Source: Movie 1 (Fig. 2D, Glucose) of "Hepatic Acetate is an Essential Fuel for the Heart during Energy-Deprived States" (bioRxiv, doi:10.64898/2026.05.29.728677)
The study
The authors ask which circulating metabolites the heart can use when nutrients are scarce, using fasted mice, perfused mouse hearts and primary mouse cardiomyocytes, with a focus on acetate.

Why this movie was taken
It belongs to a set filming cultured cardiomyocytes under different fuel supplies: energy restriction (glucose-free medium plus 40 µm-olar etomoxir, which limits fatty acid use, for 6 h) with or without added acetate. This file is labelled "Glucose", apparently the glucose-containing comparison; its exact medium is not stated. Cells are primary cardiomyocytes from neonatal mice (postnatal day 1-3), with no genetic change mentioned; most fibroblasts were removed by pre-plating. Single-panel transmitted-light view on an inverted microscope, with no fluorescent marker; colours carry no reporter meaning. The printed clock runs from 00:00:00 to 00:00:16, read here as 16 s, over 135 frames. Scale bar 40 µm.

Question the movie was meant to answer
Do the cells in this field show spontaneous beating in this condition and, if so, how often, how regularly and where?

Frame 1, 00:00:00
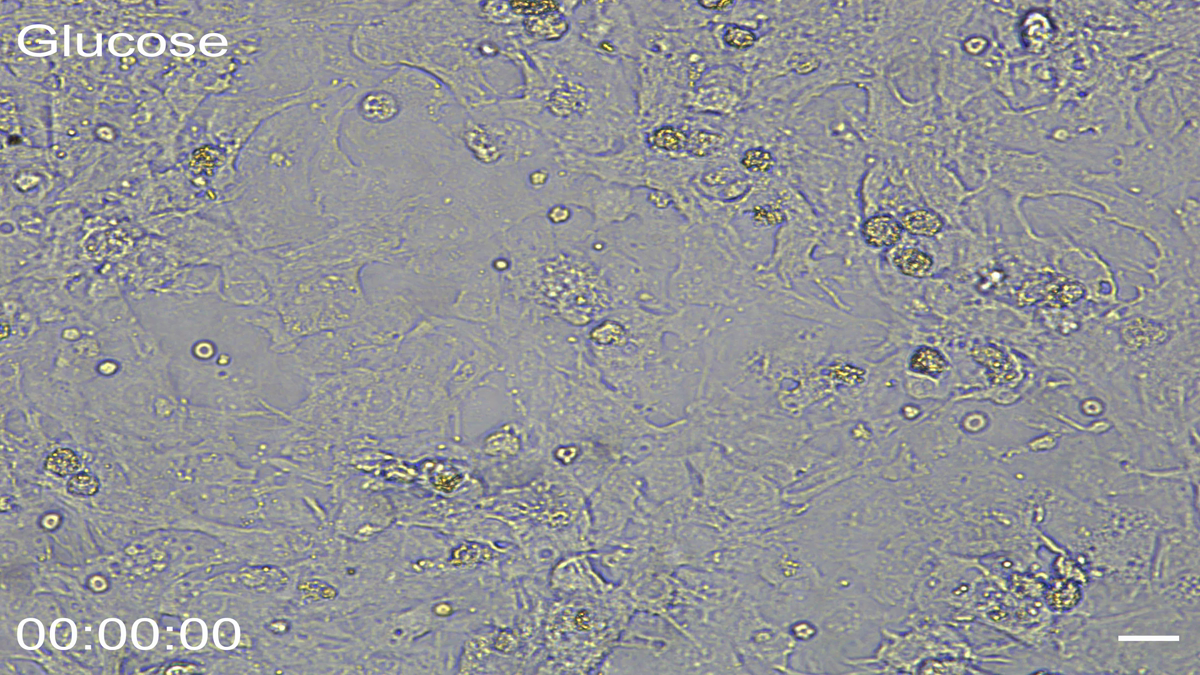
Neonatal mouse cardiomyocytes have settled here into a thin, spread, nearly continuous layer, with flat processes and overlapping edges between neighbours and a few smoother, thinly covered or bare patches. Rounded, granular cells sit on top, singly or in small clusters; these are probably poorly attached, stressed or dying cells, though a still frame cannot settle that. Some of the flattest cells may be fibroblasts that survived pre-plating, since no marker separates them.

In such cultures generally, some myocytes depolarise spontaneously. Calcium enters through L-type channels and releases more from the sarcoplasmic reticulum, and the sarcomeres shorten until SERCA and the sodium-calcium exchanger clear the calcium. Gap junctions pass the excitation on, so connected cells can twitch together. Myosin, SERCA and the sodium pump all consume ATP, which makes beating a readout of fuel supply, though an indirect one because pacemaking and coupling also matter. Here glucose is apparently available, to feed glycolysis and mitochondrial oxidation, as a comparison for energy-restricted cells with or without acetate.

At time zero the layer looks largely attached and spread, without widespread retraction. Contraction cannot be judged yet: it would appear as brief, repeated inward tugs of cells and their granules, followed by recoil.

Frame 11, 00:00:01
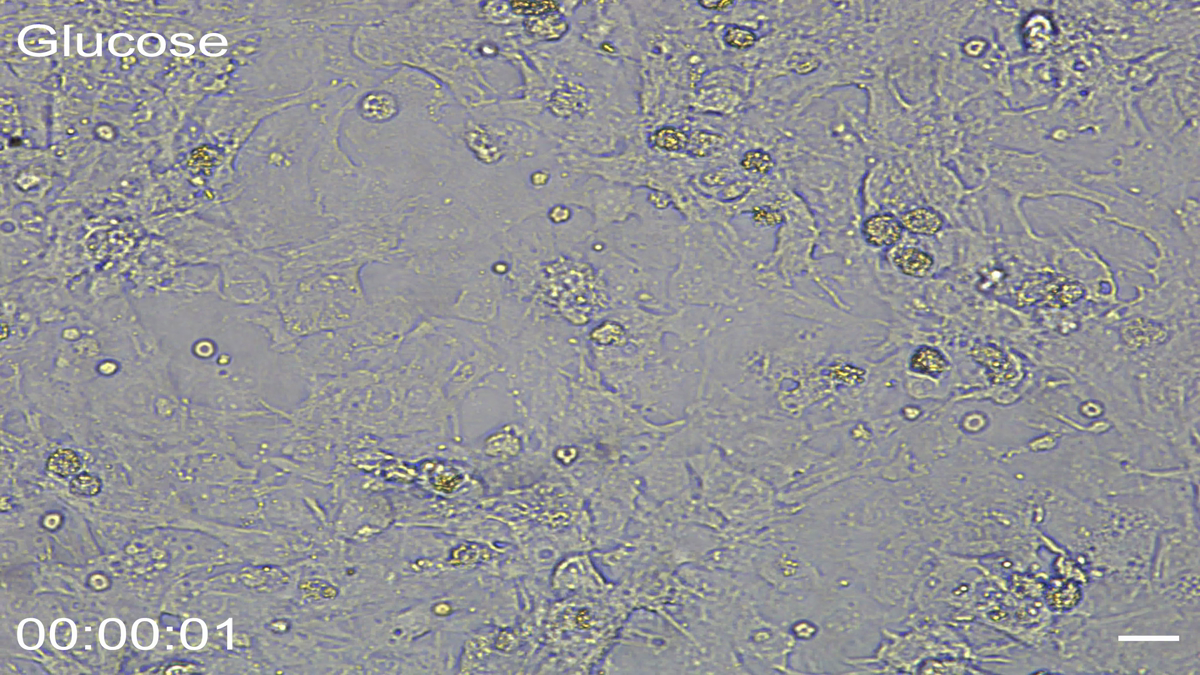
The attached myocytes are already beating within this first second. Cells are just finishing a slight movement at about 0.1 s, then rest until about 0.6 s. The layer then shortens at about 0.6, 0.9 and 1.2 s and is back at rest between pulls. The strap-like cells right of centre move most, by up to 3-4 µm. The granular cluster beside the smooth patch moves by 1-1.5 µm and the paired rounded cells at lower left by about 1 µm, each in its own direction. That pattern is local shortening with neighbours dragged along, because a stage shift would move everything alike.

Each pull lasts only one or two frames, so at about eight frames per second the twitch is easily mistaken for flicker in sharpness. Such speed fits calcium release followed by fast removal through SERCA and sodium-calcium exchange. The opening gap of about half a second is longer than the following gaps of about 0.3 s, so one beat may have been dropped, though a few beats cannot establish the rhythm.

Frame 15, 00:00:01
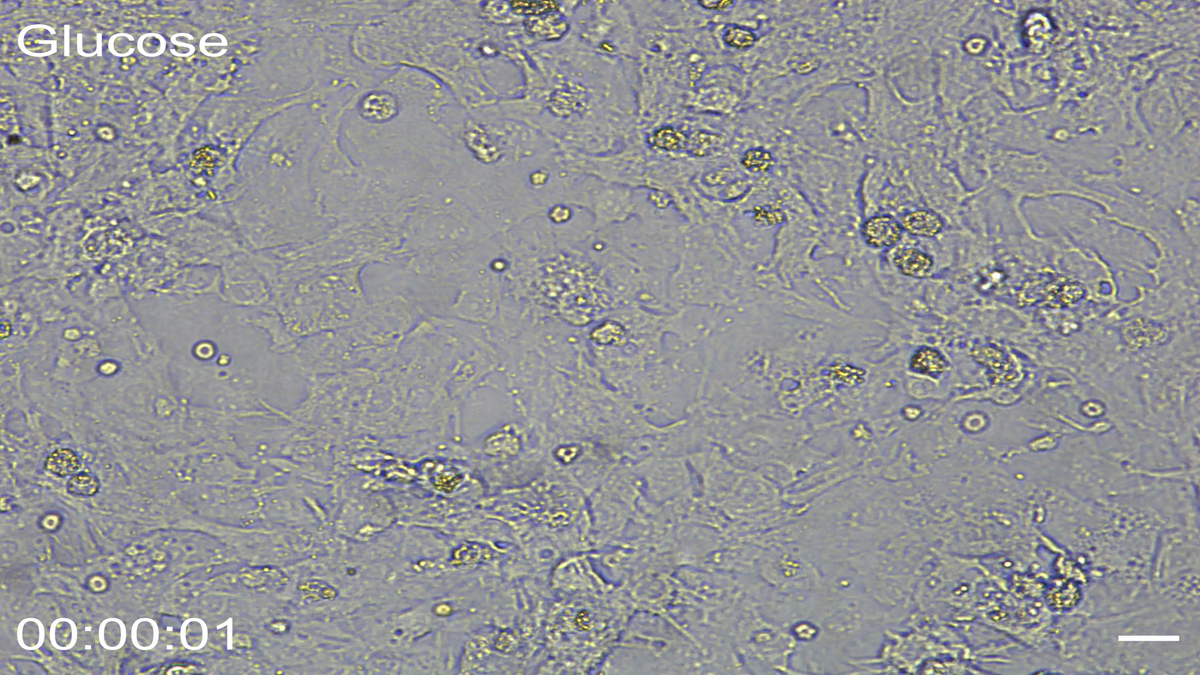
The myocytes contract once more and relax within this half second. At about 1.5 s the strap-like cells right of centre pull in by nearly 3 µm, the granular cluster above the smooth patch by about 1 µm and the paired rounded cells by just under 1 µm. Most of that is lost a frame later, and the layer is at rest by the end. The pull comes about 0.3 s after the last one, so the quick rhythm continues. The right-hand trio of rounded cells shifts by only about half a micrometre, but it does so with the others.

Neonatal myocytes generally have a less firmly held resting potential than adult ones, with less inward-rectifier potassium current and more pacemaker current, so some can drift to threshold on their own. Here one such group probably paces the rest through gap junctions, since distant cells move in the same beat. Which cells lead cannot be told from one twitch.

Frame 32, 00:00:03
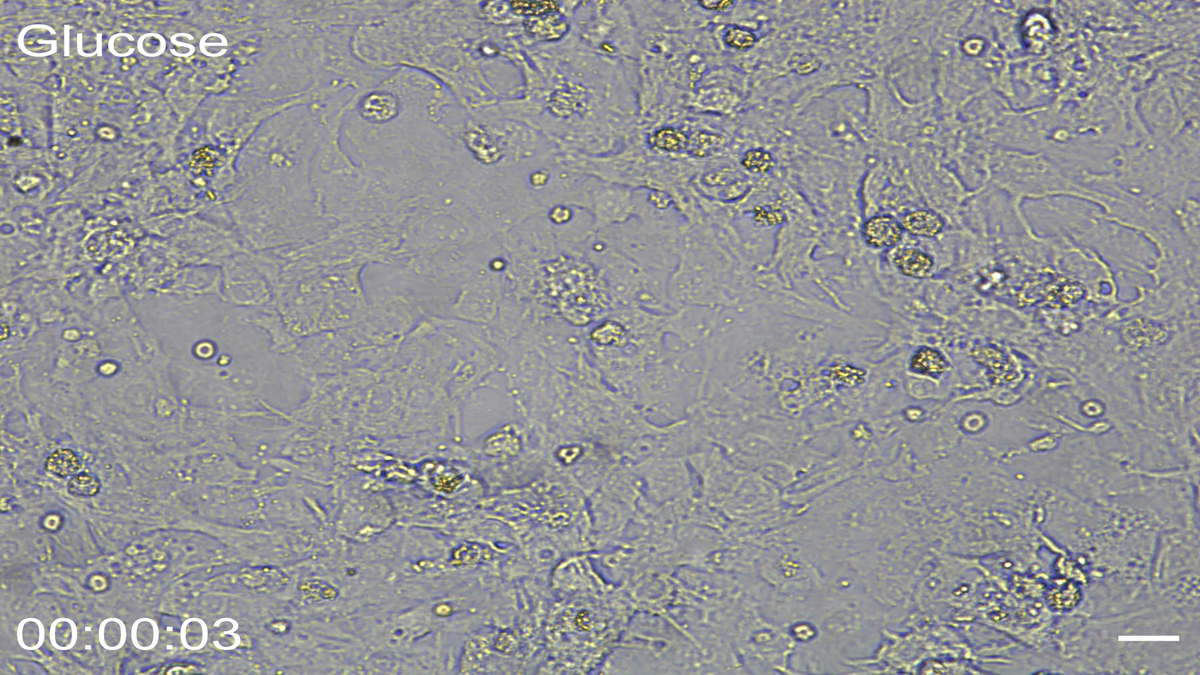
The myocytes keep beating steadily up to the three-second mark, with about eight short pulls in two seconds, roughly 0.25-0.3 s apart. Some fall between frames and are caught only as a slight shift at the start or end of a twitch. Others show the strap-like cells right of centre pulled in by 2-3 µm and the granular cluster above the smooth patch by about 1 µm. After every pull the cells return to the same resting position.

A beat every 0.3 s or so is fast but ordinary for this cell type: isolated mouse cardiomyocytes in other work averaged intervals anywhere from 0.12 to 5.3 s (PMC8178324). The rounded cells on the layer are a useful check, because a contraction below carries them along, and they shift by half to one micrometre with each strong beat. Full return each time suggests calcium is cleared before the next discharge, with no sign of contracture, although neither calcium nor ATP is measured here.

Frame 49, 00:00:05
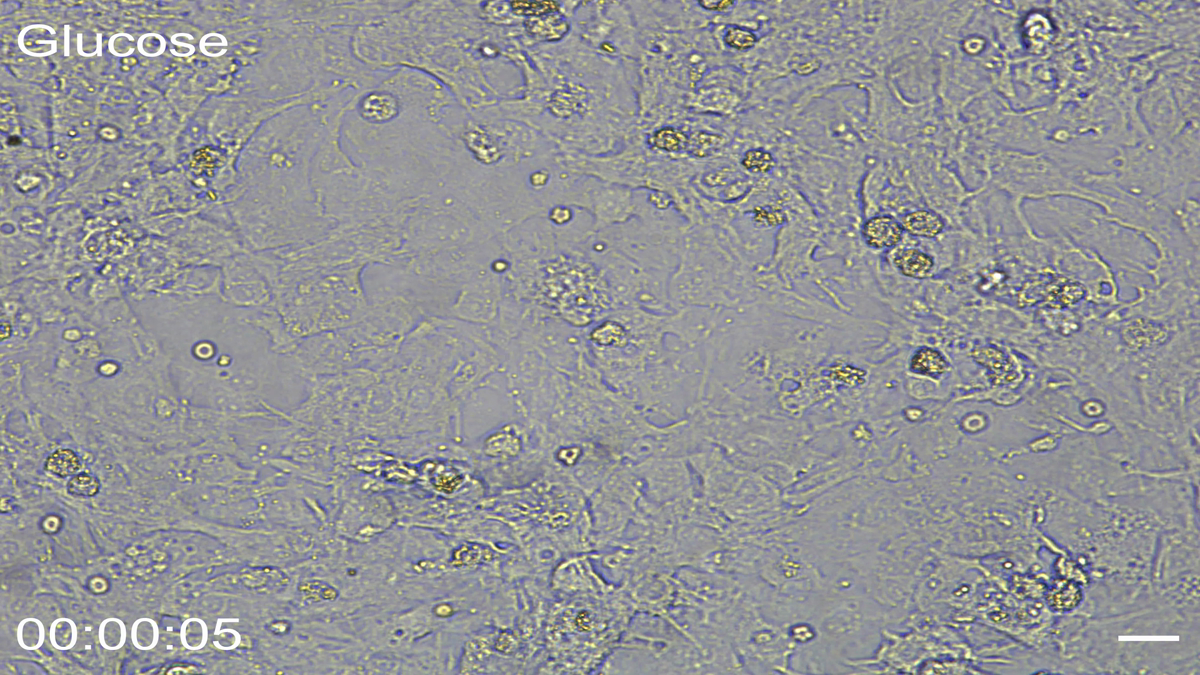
The myocytes go on beating at the same pace, with seven pulls in the two seconds up to the five-second mark, about 3.5 per second. The motion spans much of the layer. The strap-like cells right of centre move by up to 3.5 µm. The granular cluster above the smooth patch and the spread cells beside the right-hand trio move by 1-1.5 µm. The trio itself moves by about half a micrometre, more than it wanders at rest.

Nearly every part of the field with measurable motion repeats at this one rate, which fits a shared pacemaker driving gap-junction-coupled neighbours better than many independent cells. The bare patches and the flat area at lower right barely move; they may hold few myocytes, or fibroblasts that are only tugged. Cold exposure slows or stops such cultures in other work (PMC11625229), so this brisk rate argues against strong cooling, though the temperature is not stated.

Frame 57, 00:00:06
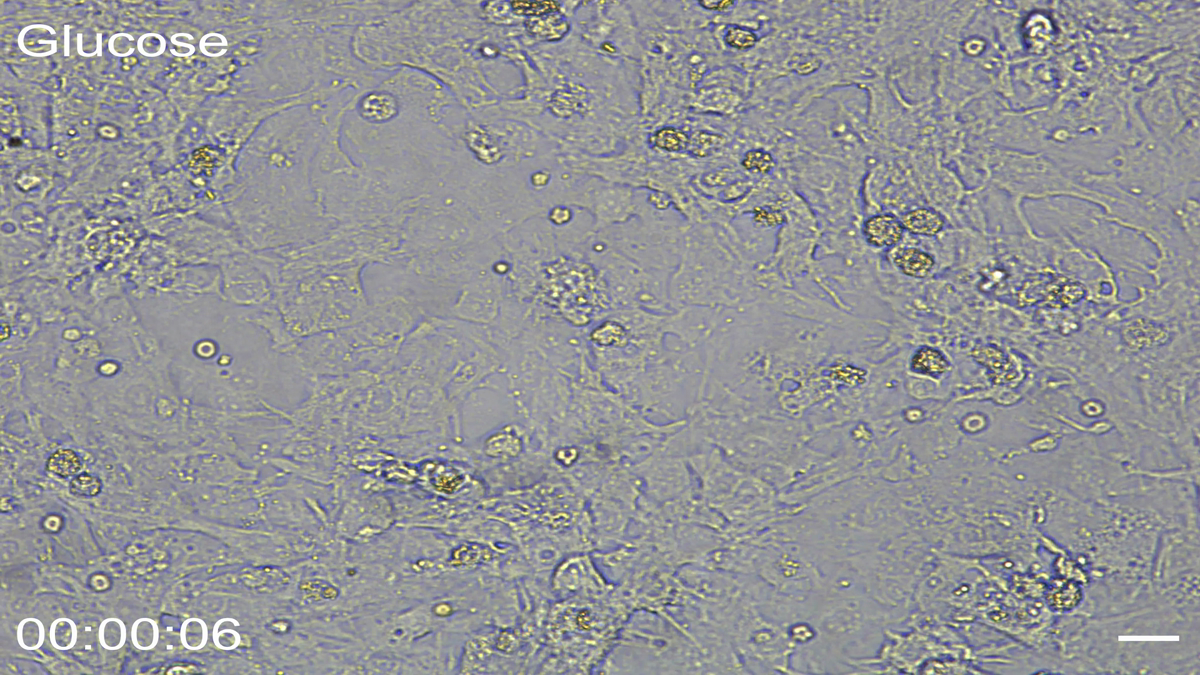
The myocytes keep their rhythm through this interval, with pulls at about 6.0, 6.3, 6.5 and 6.7 s, the last still under way. The first is caught only at its edges. At 6.3 s the strap-like cells right of centre move by almost 4 µm, and the granular cluster above the smooth patch and the paired rounded cells by about 1 µm. The small body just below the centre moves by 0.5-1 µm in a different direction. Opposing directions fit cells pulling toward several local centres, because a drifting stage would carry all of them one way.

Contraction is not confined to the left: the spread cells around the right-hand trio also shorten by 1-2 µm, and the trio rides along by about half a micrometre. Heavy, rounded cells are probably poor markers of the pull beneath them. Neither the rate nor the reach of the beat has visibly changed, so excitation still spreads to the same tissue.

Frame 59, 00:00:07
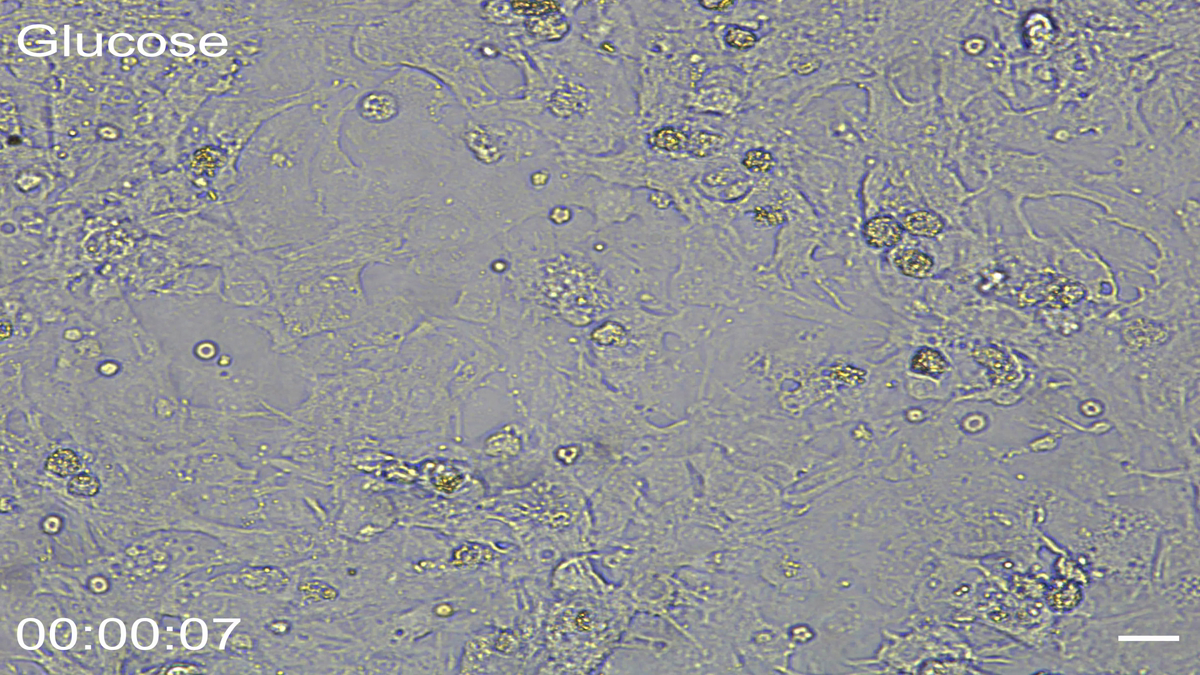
The myocytes relax from the last pull, returning to rest within about a quarter of a second. The strap-like cells right of centre recoil first and most sharply, from nearly 3 µm to under half a micrometre in one frame. The granular cluster above the smooth patch lags, still holding most of its 1 µm shift when the straps have almost let go, and returns a frame later. The right-hand trio slips back by about half a micrometre with them.

The stagger suggests that the upper-left cells are excited slightly later, or hold tension slightly longer, than the strap-like group. Slow spread through imperfect coupling would give such a delay, but passive lag in dragged cells could too. Fast recoil fits calcium being cleared by SERCA and sodium-calcium exchange, cross-bridges detaching, and stretched cytoskeleton and adhesions springing back. SERCA and cross-bridge detachment need ATP, so this argues against rigor but does not measure fuel supply.

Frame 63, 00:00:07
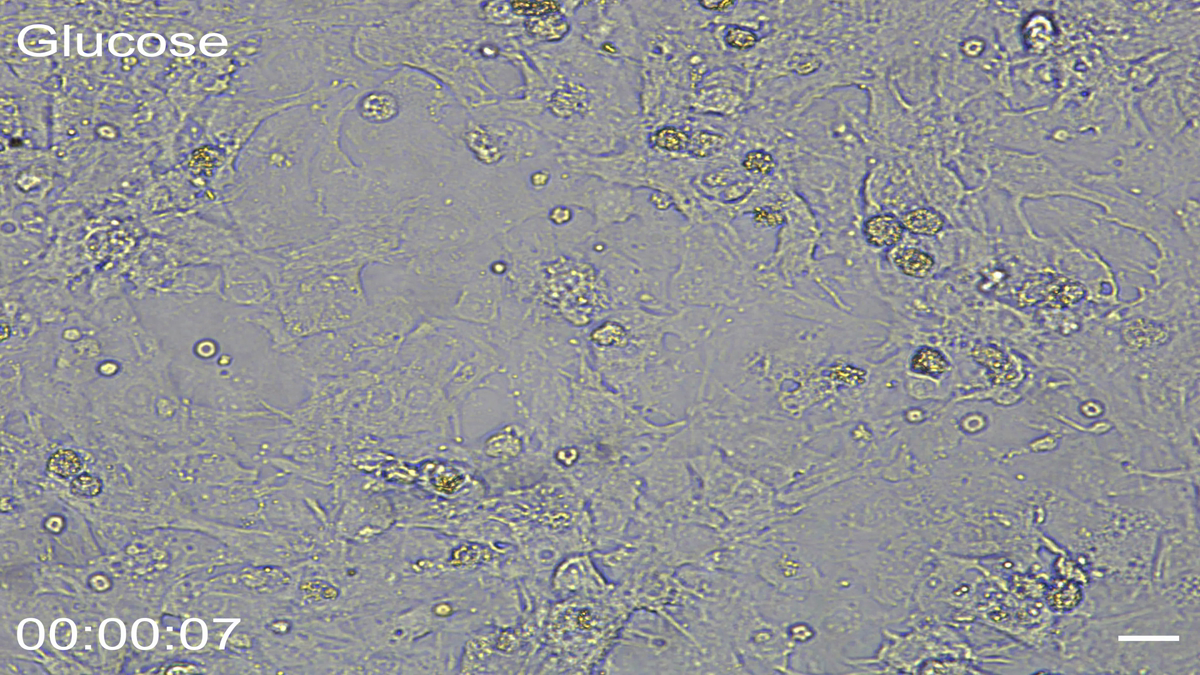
The myocytes contract twice in this half second, with a clear rest between. At about 7.1 s the strap-like cells right of centre pull in by nearly 4 µm, the granular cluster above the smooth patch by about 1 µm and the paired rounded cells at lower left by about 1 µm. All are back at rest for the next two frames. The second pull begins about 0.3 s after the first, and the same cells are shortened again in the last frame. The right-hand trio moves with both pulls, by about half a micrometre.

The repeat in the same cells, at the spacing of the earlier beats, suggests that sodium and L-type calcium channels recover in time for every impulse. There is no sign that alternate impulses fail. The pulls differ in apparent size partly because each is caught at a different moment of the twitch, so beat strength cannot be compared from one pull to the next.

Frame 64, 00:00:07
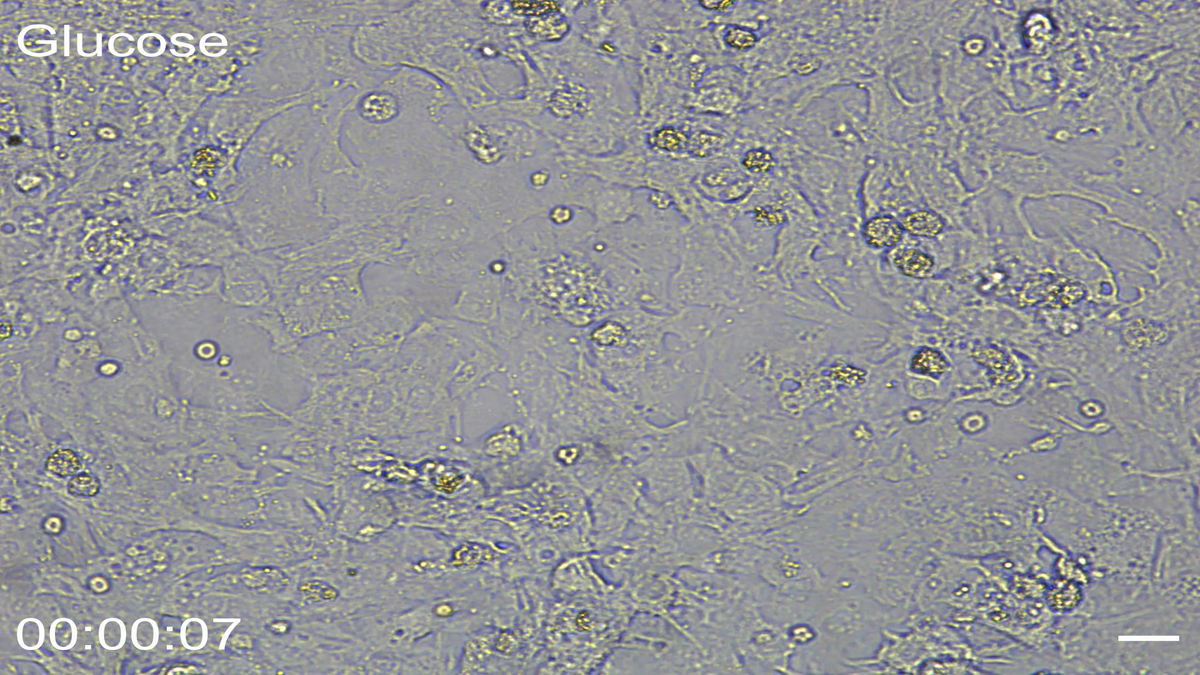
The myocytes relax completely in this single step, about 0.12 s. The strap-like cells right of centre slip back by about 3.5 µm, and the granular cluster above the smooth patch and the paired rounded cells at lower left by about 1 µm. The right-hand trio returns by half a micrometre, so the whole coupled area lets go nearly together.

An entire twitch therefore seems to last somewhat over a tenth of a second, leaving more than half of each beat interval at rest. That fits a brief calcium transient cleared well before the next one, which is what lets these cells relax fully at over three beats per second. The rhythm so far is sustained rather than intermittent.

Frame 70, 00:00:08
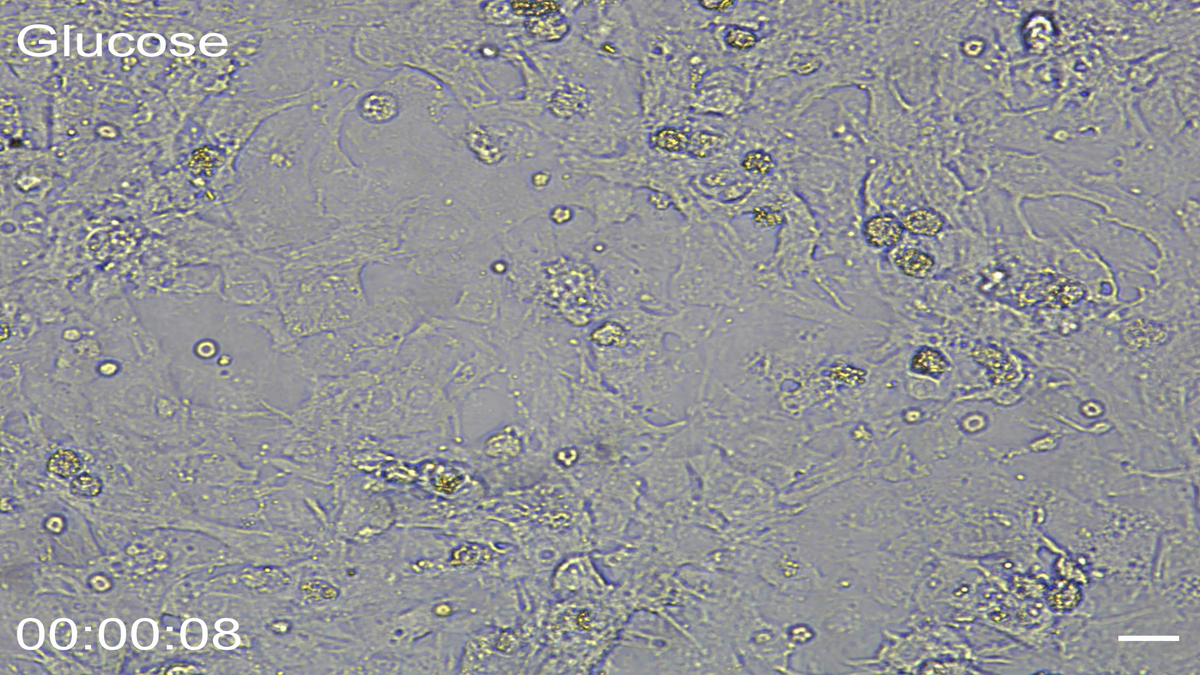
The myocytes beat three times as the clock reaches eight seconds, at about 7.7, 8.0 and 8.3 s, and are still pulled in at the end. The strap-like cells right of centre move by about 3 µm in each. In the middle beat they are already strongly shortened while the granular cluster above the smooth patch has hardly moved; a frame later the straps are letting go and the cluster has pulled in by about 1 µm. In the last pull the cluster moves by about 1.7 µm.

This is the clearest sign yet that shortening reaches the upper-left cells after the strap-like group, probably by a few hundredths of a second. Excitation could be spreading slowly through patchy gap-junction contacts, past bare gaps and fibroblasts. Since frames are 0.12 s apart, the delay is only roughly known, and it does not show where the beat begins.

